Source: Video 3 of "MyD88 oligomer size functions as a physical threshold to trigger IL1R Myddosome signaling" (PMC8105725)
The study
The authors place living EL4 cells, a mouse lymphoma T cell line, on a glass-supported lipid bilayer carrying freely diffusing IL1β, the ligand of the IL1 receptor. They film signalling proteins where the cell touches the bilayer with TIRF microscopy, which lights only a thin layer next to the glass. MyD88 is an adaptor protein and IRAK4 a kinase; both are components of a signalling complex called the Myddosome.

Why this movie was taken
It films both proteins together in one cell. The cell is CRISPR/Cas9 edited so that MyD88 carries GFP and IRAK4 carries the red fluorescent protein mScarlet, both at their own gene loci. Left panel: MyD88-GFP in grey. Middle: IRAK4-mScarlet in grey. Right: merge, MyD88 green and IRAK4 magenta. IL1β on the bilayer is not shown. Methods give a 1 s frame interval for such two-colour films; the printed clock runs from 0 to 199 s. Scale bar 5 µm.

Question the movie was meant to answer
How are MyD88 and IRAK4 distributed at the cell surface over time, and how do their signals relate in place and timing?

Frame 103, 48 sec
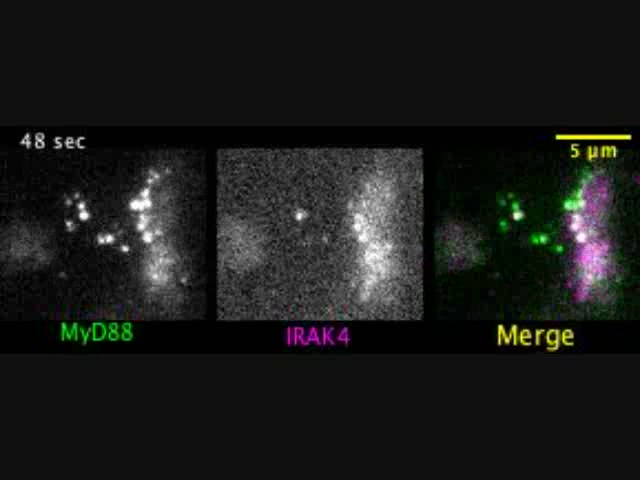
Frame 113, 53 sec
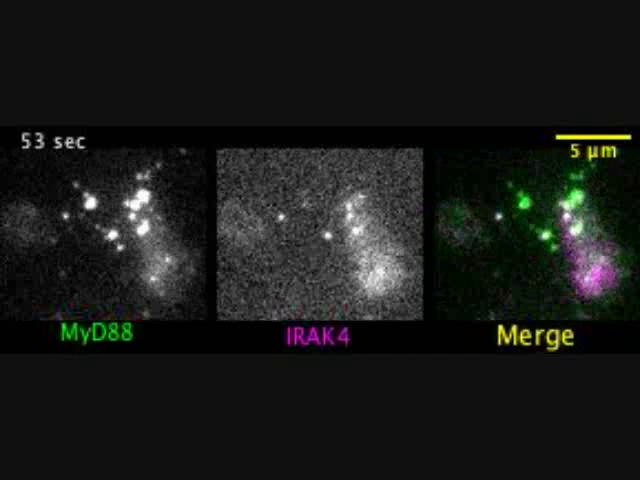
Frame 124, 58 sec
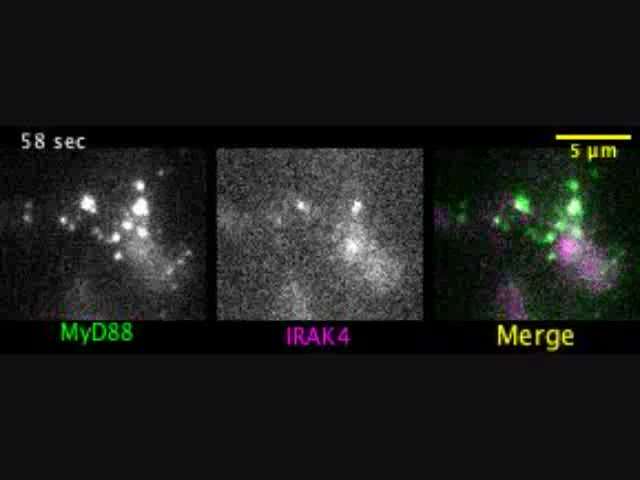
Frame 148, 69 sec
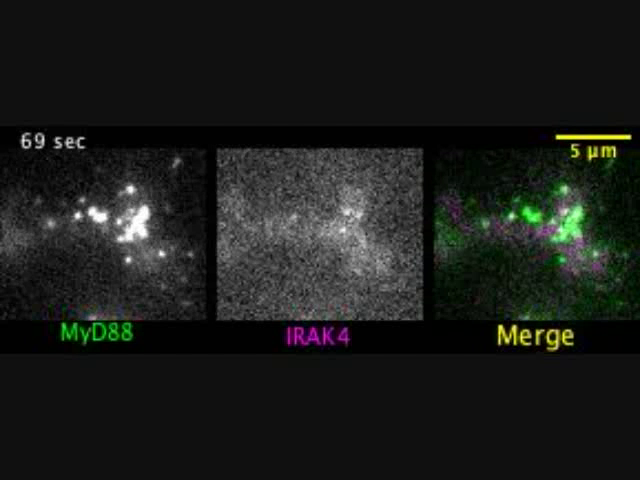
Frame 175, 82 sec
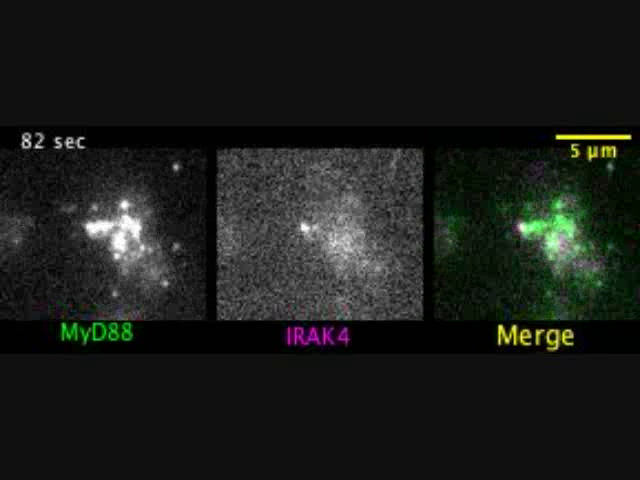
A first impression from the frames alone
From about 50 s, lasting IRAK4 recruitment seems to favour MyD88 complexes at the edge of a group over those in its packed core. Seen: after about 50 s most of the distinct, multi-second IRAK4 spots sit on edge or isolated puncta. Examples are the outlying punctum at 52-53 s, the chain's outer punctum at 60-67 s, the row's outer end at 78-90 s, the knot's lower edge from 87 s, the upper edge at 124-132 s, the lobe's outer edge at 123-131 s, the chain end at 164-170 s, the bridging punctum at 176-183 s and the tip at 196 s. The equally bright or brighter core mostly lacks stable spots. The notes list these sites separately and do not state the shared pattern. Inference: close packing could limit access of kinase or compete for it, edge complexes could be younger, or they could lie under better-supplied membrane. Caveats: the core is saturated in MyD88 and partly under haze, so core IRAK4 is harder to detect, and small groups have many edge members by chance.

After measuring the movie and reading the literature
No clear edge preference for IRAK4
In this one cell, 14 of 33 lasting spots of the kinase IRAK4 sat on MyD88 puncta at the rim of a group, against 13 expected by chance, and rim puncta carried no more IRAK4 than packed ones once overlapping light was separated.

Tests that could not be run come first: the file holds one cell with IRAK4, its MyD88 display is clipped, and complexes cannot be aged reliably in the core. The tests that could be run went mostly against the proposed pattern.

When an EL4 cell meets IL1-beta on a bilayer, MyD88 puncta form, move and gather into a knot, and IRAK4 appears on some. The first reader saw lasting IRAK4 spots after about 50 s at rims and tips rather than in the packed core. The named spots are there. The claim that the core mostly lacks stable spots is not upheld: 7 of 33 multi-second tracks lie on surrounded puncta, 12 are intermediate and 14 at an edge, against 8.2, 11.8 and 13.0 expected from bright puncta in the same frames. Changing spot threshold and minimum length gave no edge excess in any of six settings.

Several measurements pointed the other way. Among puncta of equal raw brightness, edge ones score more often (19.4% against 9.3%) and carry more mean IRAK4 after 100 s. A regression on local contrast agrees. Late tracks alone favour the edge (9 of 15, p 0.046), but that window was picked afterwards and five of six settings lose it.

The raw-brightness result has a likely cause. In the core, neighbours' light overlaps on a clipped display, so puncta that look as bright hold less fitted MyD88 (102 against 147). The source paper shows that IRAK4 prefers larger assemblies. When overlapping puncta and background were fitted together in both channels and MyD88 was matched, edge minus core was -13.3 at 48-100 s, -1.2 [-4.6, 2.5] at 100-200 s and +1.6 [-0.9, 5.9] at 160-200 s. The fit recovered artificial spots equally in all classes. Missed detection matters less: only dim artificial spots were lost more in the core (36% against 62% recovered); most detected spots are brighter.

Cause is untested. Supply by better-lit membrane is disfavoured, since haze is stronger over core puncta. IRAK1 in Video 4, one cell, gives higher edge rates in two windows and lower in two, and fills the densest MyD88 ring.

The paper's text passages and Figs 4, S4 and 5 show no analysis of position within a group; Fig 5B shows IRAK4 on central large puncta. The group's later paper finds that density favours downstream recruitment.

Conclusion: individual rim sites are real; a rim preference is not established in this cell, and crowding need not be invoked. A small late deficit in the core cannot be excluded without raw data from many cells.

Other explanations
R1, real exclusion or competition in the packed core. For: raw-matched deficit, contrast regression and the post hoc late track count. Against: core equal or higher at matched fitted MyD88, chance-level tracks, contrast bins equal at 100-200 s, IRAK1 plentiful in the dense ring of Video 4. About 8%; mechanism untested. R2, older core complexes that lost or bleached IRAK4. For: IRAK4 fades everywhere and the raw core value is near zero after 160 s; FRAP shows little IRAK4 replacement. Against: track ages show no consistent difference (17/13/12 s at 48-100 s, 12/16/14 s at 100-200 s; core tracking unreliable); late matched difference includes zero. About 7%. R3, better-supplied membrane at the edge. Against: IRAK4 haze is higher over core than edge puncta (115 vs 98). About 2%. R4, filter bias from the haze dome or channel shift. Against: off-puncta controls +0.5 core, -0.4 edge; alignment within 1 px. About 3%.

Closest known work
Nearest, opened: PMC8105725 (keyword passages): IRAK4 recruitment rises with MyD88 size and lifetime, same cell and probes; it does not appear to test position in a group. What remains as new is only a null result on position in one cell. PMC10561168 (opened at keyword passages): dense Myddosome clusters recruit more TRAF6/LUBAC, pIKK and pp65; same system, downstream proteins, density helps. PMC13687090 (opened at keyword passages): MyD88-IRAK4 assembly with and without the kinase domain; no position analysis seen. PMC5825206 (abstract only): TLR4 Myddosome assembly in macrophages. Two searches aimed at edge or core exclusion found no Myddosome match.

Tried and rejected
Single-frame hits by raw brightness (gradient only in the brightest, saturated bin; adjusted edge term 0.22 [-0.22, 0.71]). Band-pass contrast bins (equal at 100-200 s) and a contrast regression (edge +5.6; still +4.4 without the three longest sites, so not one site), a check: rejected as a matching variable because neighbours compress contrast, but it remains evidence against my reading. Spike-weighted track nulls (edge p 0.68 and 0.52 from 48 s; 0.09 and 0.04 from 100 s). Mask-depth bins failed (nearly all puncta in one bin). Merge panel is clipped too. Not possible: raw unclipped data, several cells, reliable age of core complexes.

